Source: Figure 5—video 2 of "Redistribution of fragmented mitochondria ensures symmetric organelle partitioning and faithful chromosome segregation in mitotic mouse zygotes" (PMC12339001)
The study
The authors ask what Drp1, a protein needed for mitochondrial fission, does in early mouse embryos. They remove it from fertilized one-cell zygotes at the pronuclear stage by Trim-Away: Trim21 mRNA and an anti-Drp1 antibody are injected, so the cell degrades its own Drp1. They then film the first cleavage division.

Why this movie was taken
It gives two live examples of Drp1-depleted zygotes; the caption mentions no control. Text cards introduce the examples; the first is labelled A. In the last frame, the left panel is fluorescence: mt-GFP (green) marks mitochondria and H2B-mCherry (red) marks chromosomes. The right panel appears to be a transmitted-light view of the same embryo. Fluorescence is a Z-projection of 10 sections, 3.5 µm apart, every 10 min. The clock (hours_minutes) counts from nuclear envelope breakdown and ends at 08_00. White arrowheads were added by the authors. No scale bar is seen in the frames supplied.

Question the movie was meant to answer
Without Drp1, where are the mitochondria and chromosomes over time, and how does the cell divide?

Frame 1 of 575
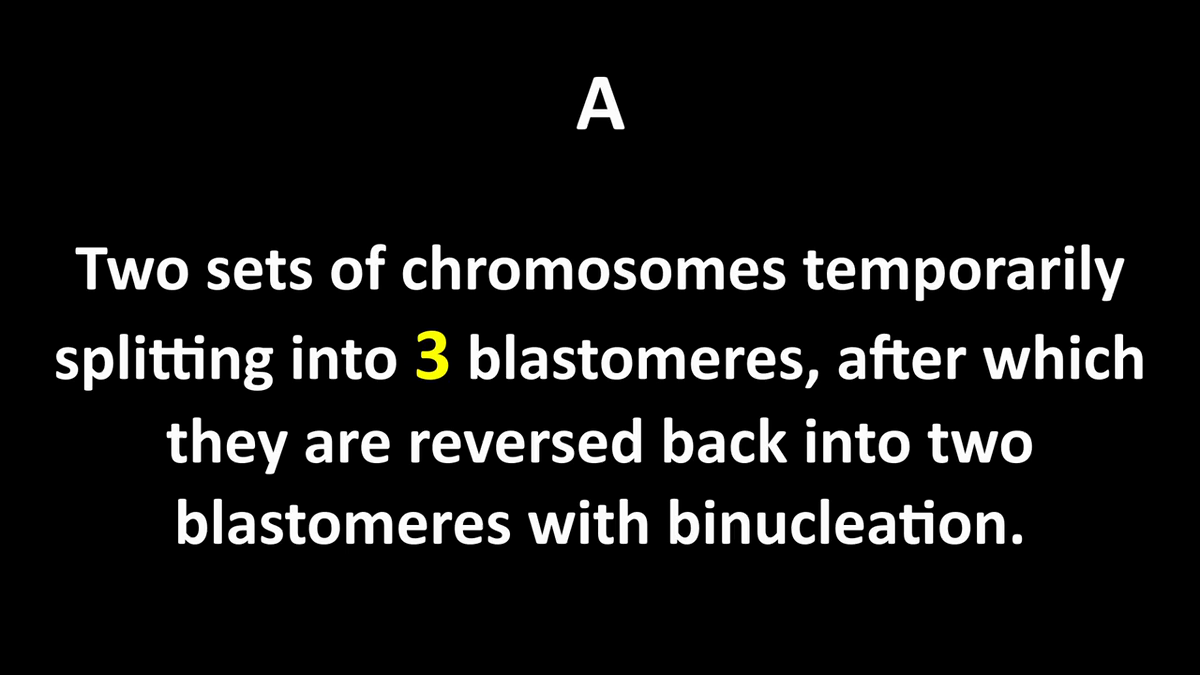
The mouse zygote is a single large cell carrying its maternal and paternal genomes in separate pronuclei. After nuclear envelope breakdown, known work shows that microtubules assemble around each parental chromosome set without centrioles, and the two arrays then align so that both genomes segregate along one axis. The anaphase spindle tells the cortex where to build the actomyosin furrow, normally giving two blastomeres with one nucleus each. Mitochondria, inherited from the egg, have to be shared between them. Drp1, a GTPase that constricts and cuts mitochondria, helps keep them small and dispersed; mouse oocytes lacking it accumulate clumped mitochondria.

Here Trim21, a ubiquitin ligase, binds the injected anti-Drp1 antibody and sends Drp1 to the proteasome. The experiment then asks whether mitochondria that cannot divide properly disturb chromosome position and cleavage, with mt-GFP reporting the former and H2B-mCherry the latter.

No embryo is visible yet, so its state cannot be judged. The opening card gives the authors' reading of example A: chromosome sets split temporarily among three blastomeres, then the cell reverts to two, with binucleation. The "two sets" are probably the parental genomes failing to unite, and the reversal probably means a furrow that regresses; both need checking against the movie.

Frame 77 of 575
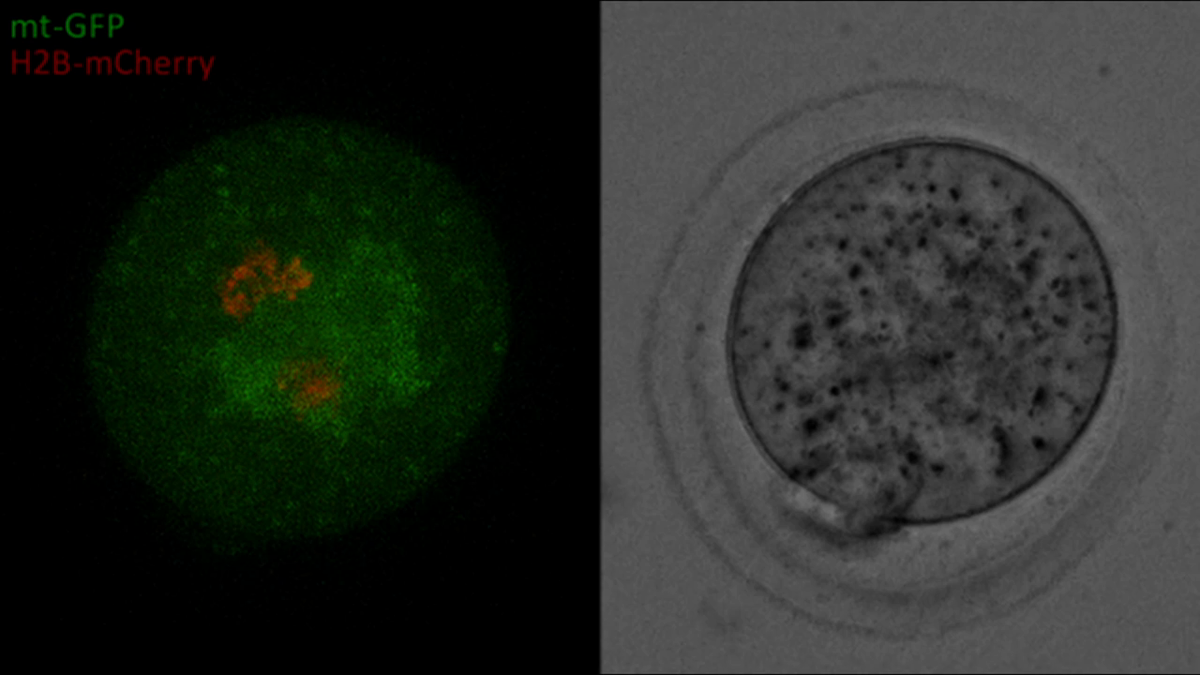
The zygote has entered mitosis with its chromosomes still in two separate groups, about a quarter of a cell diameter apart. H2B-mCherry shows one group as a loose arc of condensed clumps and the other as a hazier patch, possibly deeper in the cell. These are probably the maternal and paternal genomes just after nuclear envelope breakdown. Separated anaphase sets could also give two groups, but the irregular, unaligned clumps and the round, unfurrowed cell argue against that.

Mitochondria, reported by mt-GFP, are concentrated in a broad central mass that surrounds one group and fills much of the space between the two, while the outer cytoplasm holds few. Some gathering around the spindle is normal in mouse zygotes. Without Drp1, though, mitochondria probably clump more and could physically hinder the two groups from meeting. This frame shows the arrangement but cannot prove that obstruction, and parental genomes may simply not have come together yet.

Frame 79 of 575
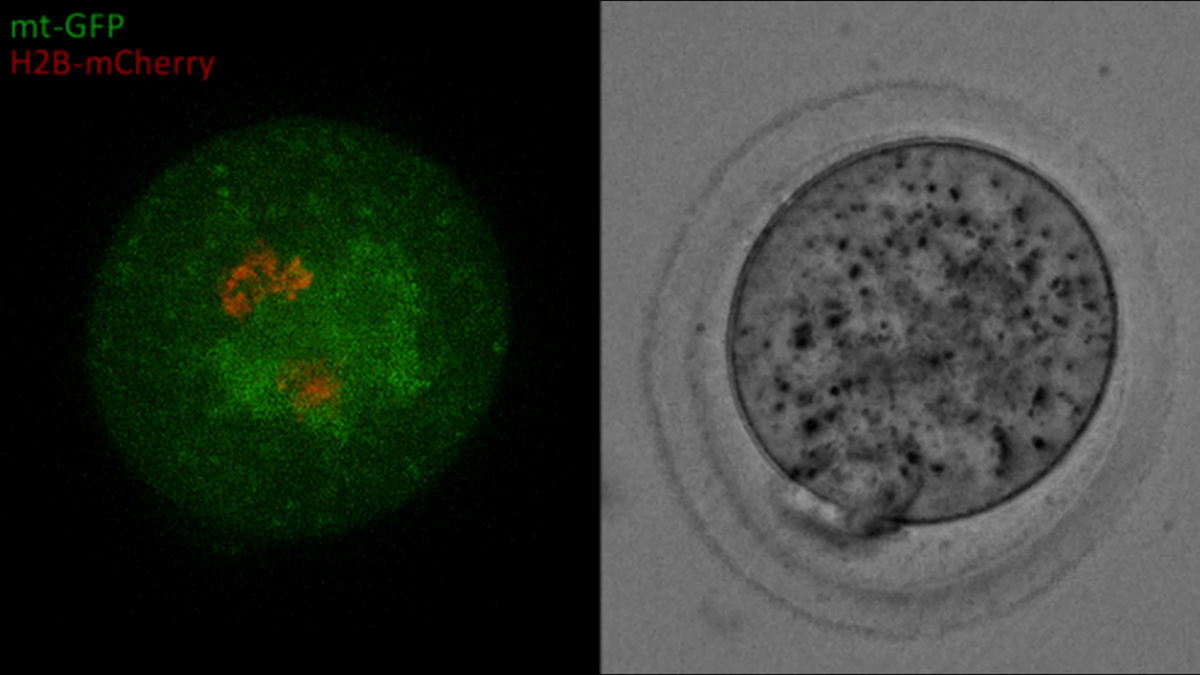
The zygote has not visibly changed: both chromosome groups keep the same shape and spacing, the mitochondria hold the same central mass, and the cell remains round with no furrow. Individual clumps and cytoplasmic granules sit exactly where they were, so these two frames are probably the same time point, shown while the picture fades in. The overall brightening affects the transmitted-light view too, and so does not report more mt-GFP or further chromosome condensation.

The stillness therefore says nothing about whether the two groups, probably the parental genomes, are stalled or still moving together. Mitochondrial obstruction remains a guess until later time points show whether the groups approach each other and whether the mitochondria between them shift.

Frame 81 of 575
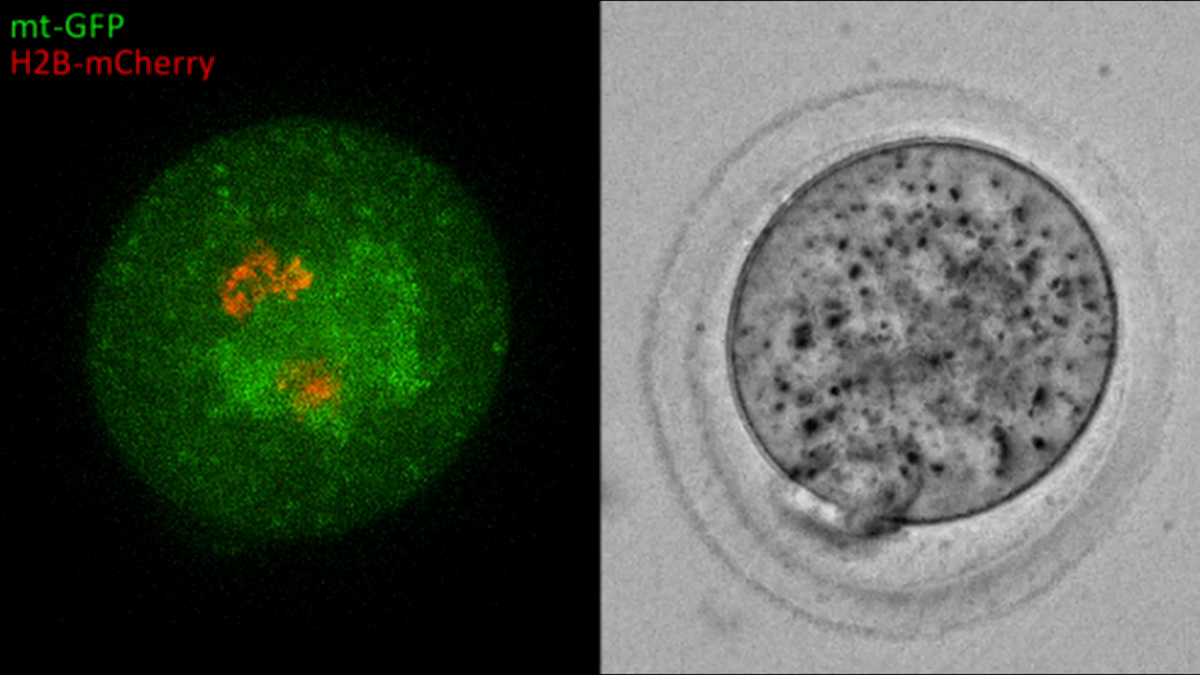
The zygote has not visibly changed. Both chromosome groups, the mitochondrial mass and the round cell outline stay in place while the picture finishes fading in, so this is probably still the same time point and says nothing about whether the chromosomes are stalled.

The clearer view does sharpen the starting arrangement. The two probable parental genomes sit in different mitochondrial surroundings: one is embedded in the mt-GFP-rich mass, while the arc of clumps lies at its edge, with few mitochondria on its outer side. Scattered bright mt-GFP spots in the outer cytoplasm are probably small mitochondrial clusters, as expected when fission is lost, although this resolution cannot show whether individual mitochondria are elongated or merely aggregated. If the central mass does hold the genomes apart, the outlying group should stay excluded as the spindle forms; if it moves in freely, that idea weakens.

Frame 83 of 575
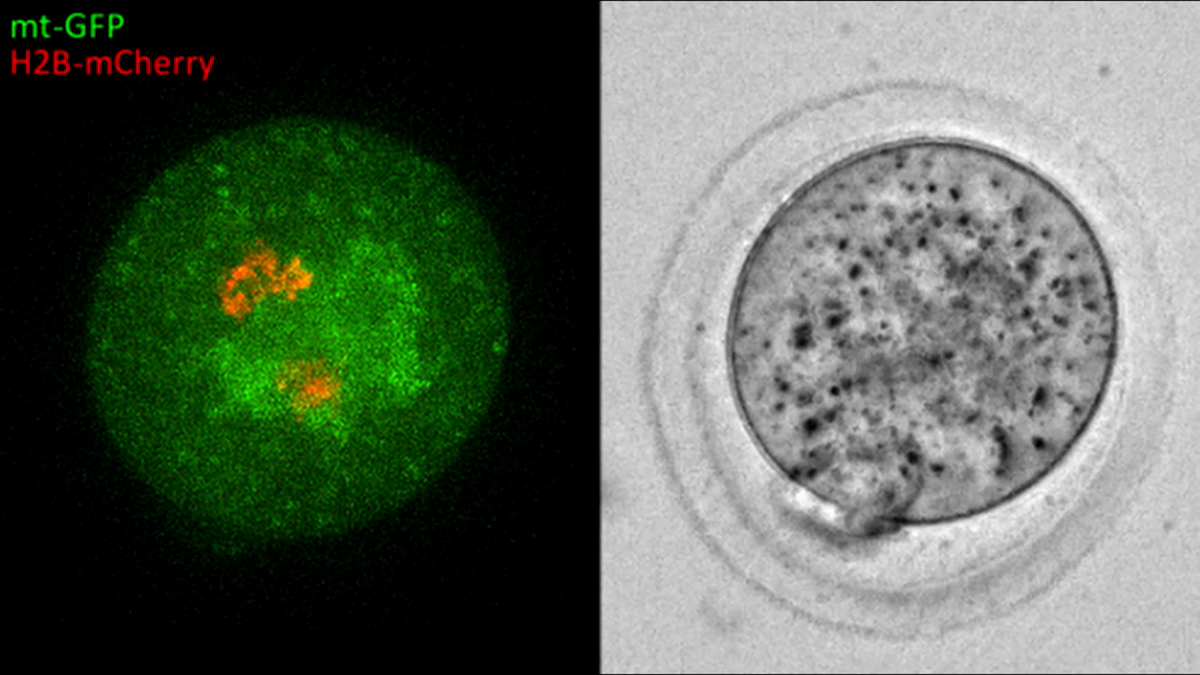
The zygote did not visibly change. Both chromosome groups, the mitochondrial mass and the unfurrowed cortex hold their positions while the picture finishes fading in, so this is probably still the same time point. It cannot yet show whether the genomes are stalled.

The now clear transmitted-light view adds one point about stage. A small, refractile body pressed against the zygote inside the zona pellucida is probably a polar body, the discarded product of the egg's meiosis. Neither H2B-mCherry group lies at that site; both sit well inside the zygote. This fits the reading that they are the maternal and paternal genomes rather than one genome plus polar body chromatin. The polar body shows no obvious H2B-mCherry, perhaps because it had already separated when the reporter was introduced, so this marker may not reveal its DNA.

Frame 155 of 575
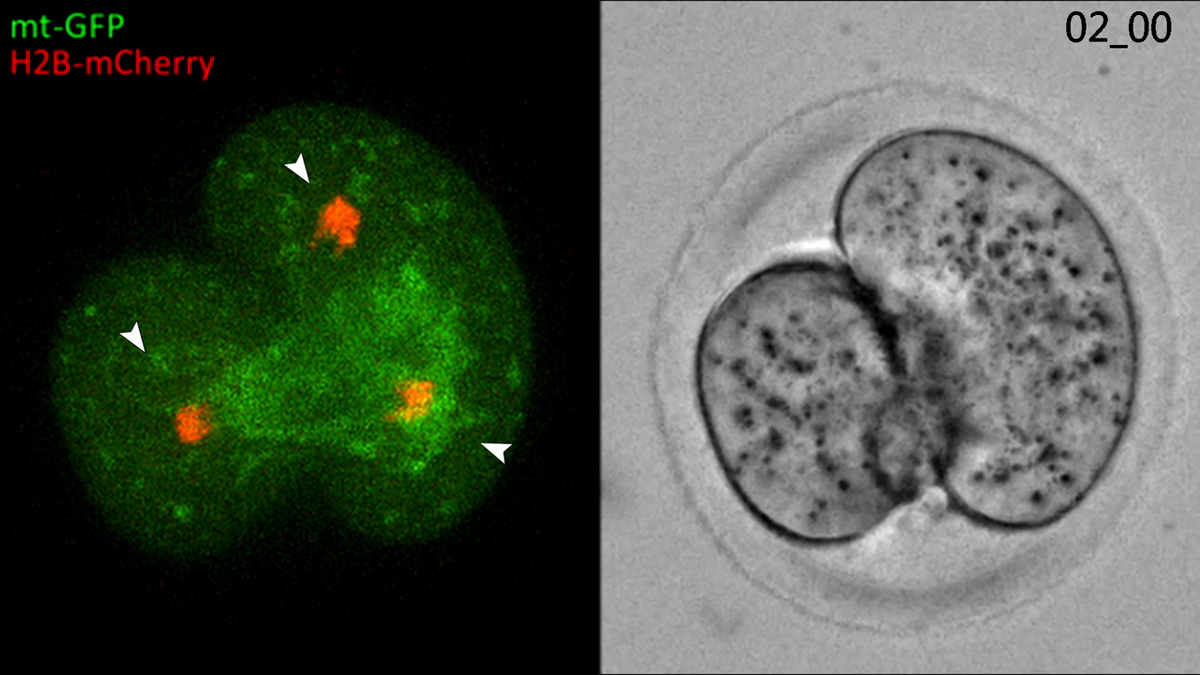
The zygote has segregated its chromosomes along more than one axis and is cleaving in more than one direction. The first recorded picture was nuclear envelope breakdown (00_00). By 00_40 the chromosomes had condensed into rods and the two groups had extended toward each other; by 01_00 they lay almost end to end, and they still held that bent arrangement at 01_40, their long axes roughly 60° apart in projection rather than in one straight plate. By 02_00 three compact H2B-mCherry masses occupy three lobes, so anaphase and furrowing took at most 20 minutes.

Two dividing groups should give four sets, so either one lies outside the imaged depth or a tripolar spindle pulled the chromosomes three ways. The bent arrangement favours two parental spindles that never lined up; in mouse zygotes, misaligned parental spindles do send the genomes in different directions (PMC8563290). The left lobe is deeply furrowed off, whereas the other two show no clear boundary between them here.

Mitochondria did not block approach outright, which weakens the simple barrier idea. Their mass lay to one side and now stretches between the left and lower-right sets, leaving the upper lobe mitochondria-poor, with only about an eighth of the dense mt-GFP.

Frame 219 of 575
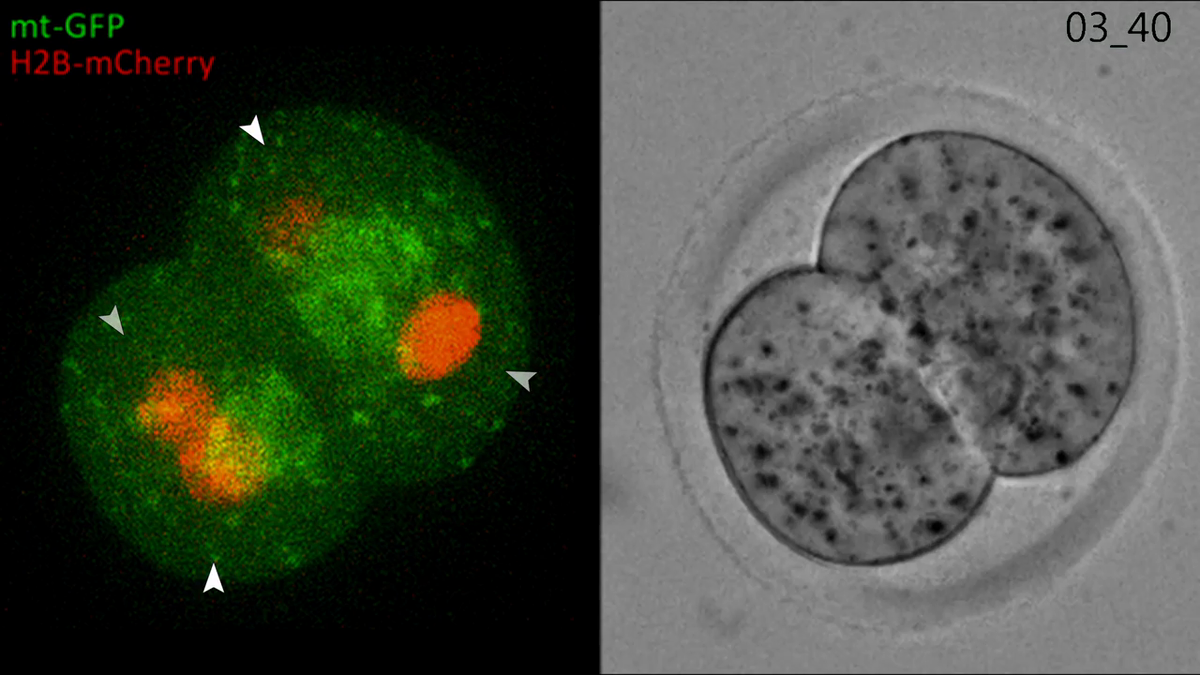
The zygote divided into three lobes that looked like three cells, then returned to two, each now with two nuclei. By 02_20 the chromosome masses were rounding and decondensing into nuclei. By 02_40 a second furrow had cut between the upper and lower-right nuclei; it was deepest at 03_00, already shallow at 03_20 and gone by 03_40. Such quick reversal means the two lobes were probably still joined by cytoplasm. The first furrow held.

A fourth H2B-mCherry body appears in the left blastomere at 03_00; it was probably outside the imaged depth until then. Two sets per blastomere fit parental genomes segregating on separate, splayed spindles, and misaligned parental spindles are known to yield binucleated blastomeres or three to four cells in mice (PMC8563290). The failed furrow may have formed between non-sister sets, without a central spindle to stabilise it, though no microtubules are shown.

Mitochondria followed the cytoplasm: the mt-GFP pool thinned at the second furrow, gave the upper lobe a larger share by 03_00, and rejoined as the furrow regressed, now lying between that cell's two nuclei. It may help keep them apart, but this is unproven.

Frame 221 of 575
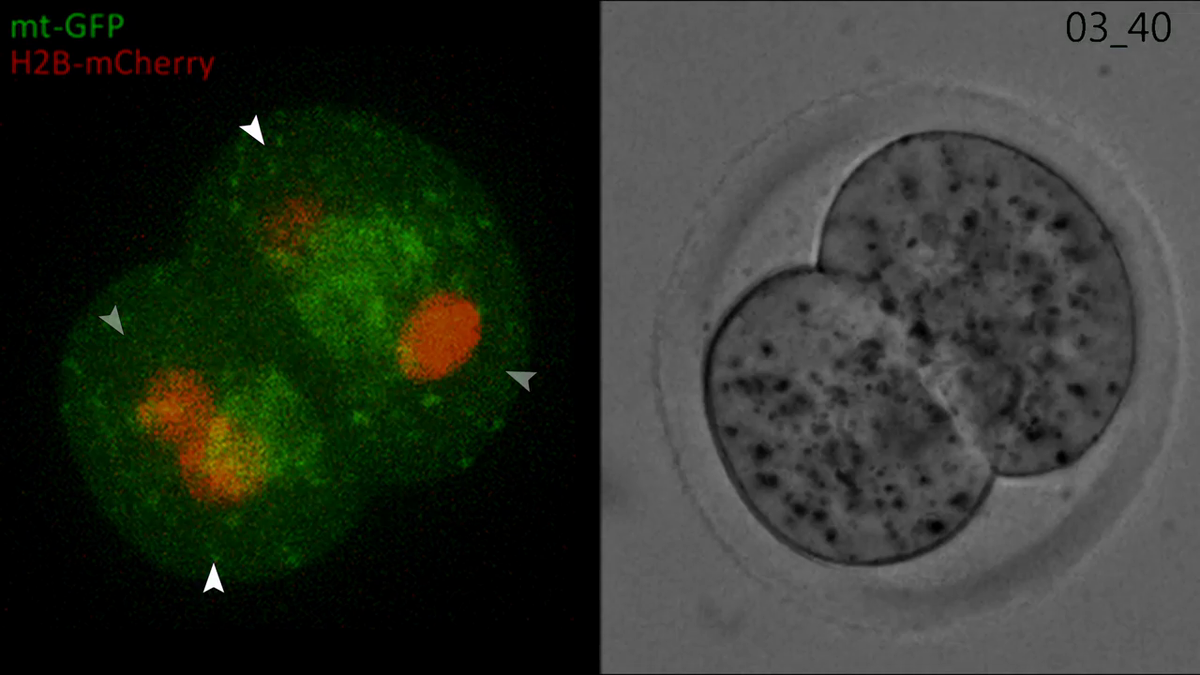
The embryo did not visibly change: it is still at 03_40, with two blastomeres and two nuclei in each, and the picture is only fading out at the end of example A. The overall dimming therefore does not report loss of mt-GFP or H2B-mCherry. Because this example stops here, it cannot show whether the paired nuclei later fuse, stay apart or enter another mitosis together.

The final arrangement gives each blastomere two H2B-mCherry nuclei and its own mt-GFP pool. The larger cell, formed when the second furrow regressed, holds about three fifths of the dense mt-GFP, lying between its widely spaced nuclei; the other holds the rest, beside nuclei that nearly touch. Those shares roughly match the cells' sizes, so mitochondria ended up shared more evenly here than the lopsided mass at anaphase suggested. Which nuclei are sisters cannot be read from this view; two genomes segregating along crossed axes across the surviving furrow remain a likely origin.

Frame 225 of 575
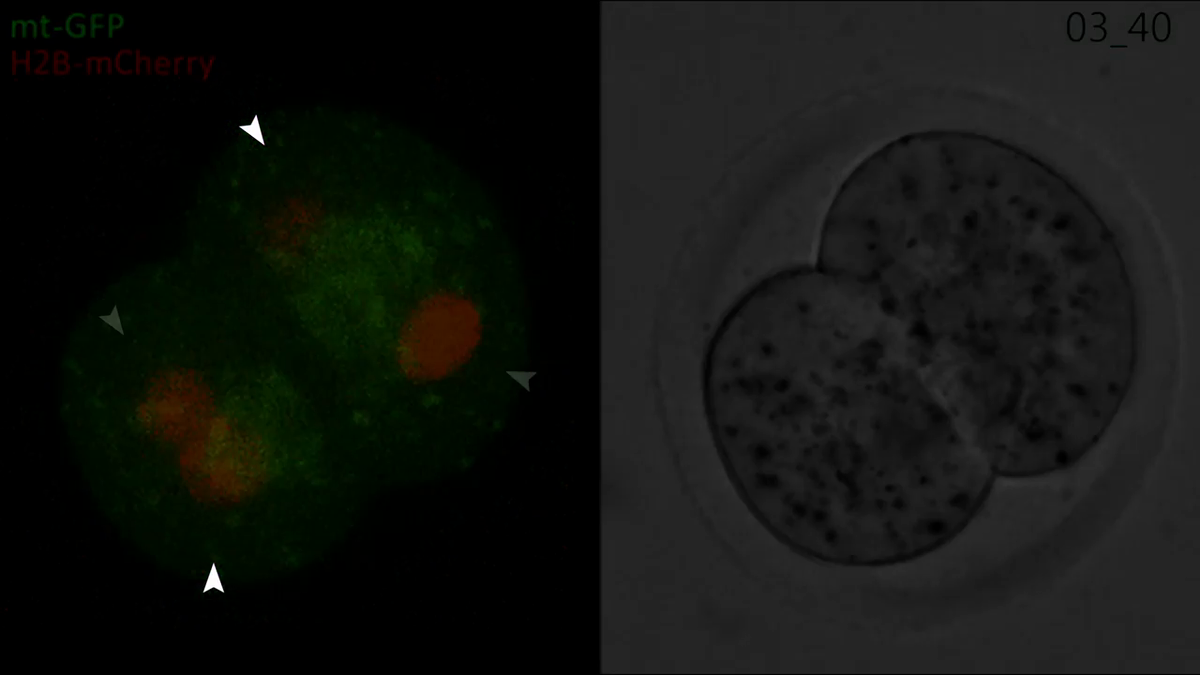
The embryo did not visibly change: the clock stays at 03_40, and both blastomeres, all four nuclei and the mt-GFP pools keep their positions while the picture fades further. This is still the end of example A, so it adds nothing about whether the paired nuclei will stay apart.

The held view does support full regression of the second furrow, since the larger blastomere has a smooth, continuous outline in transmitted light, with no cleft left between its two nuclei. Those nuclei differ strongly in H2B-mCherry signal, one bright and compact, the other faint. The faint one is probably deeper or partly outside the imaged depth, as I suggested for the set that appeared late, so the difference should not be read as unequal DNA content. Unequal segregation cannot be excluded, because chromosomes were not counted.

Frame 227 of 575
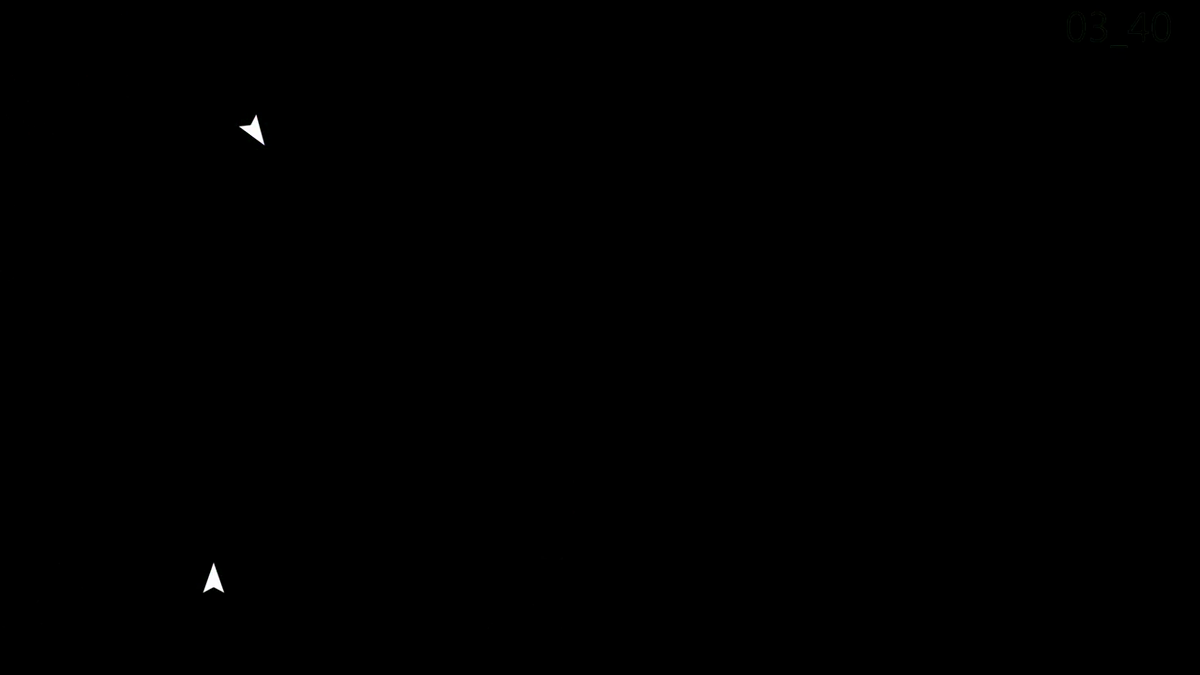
The embryo itself gives no new information here: example A has faded to black with the clock last at 03_40, so the loss of mt-GFP and H2B-mCherry signal is not a biological change. Its last visible state remains two blastomeres with two nuclei each, and whether those nuclei later fuse or enter mitosis separately is unknown.

Separate, misaligned parental spindles remain the probable cause, from the angled meeting of the two chromosome groups, the segregation into three lobes and the final count of two nuclei per cell. A single multipolar spindle is not excluded, since neither microtubules nor parental origin was labelled.

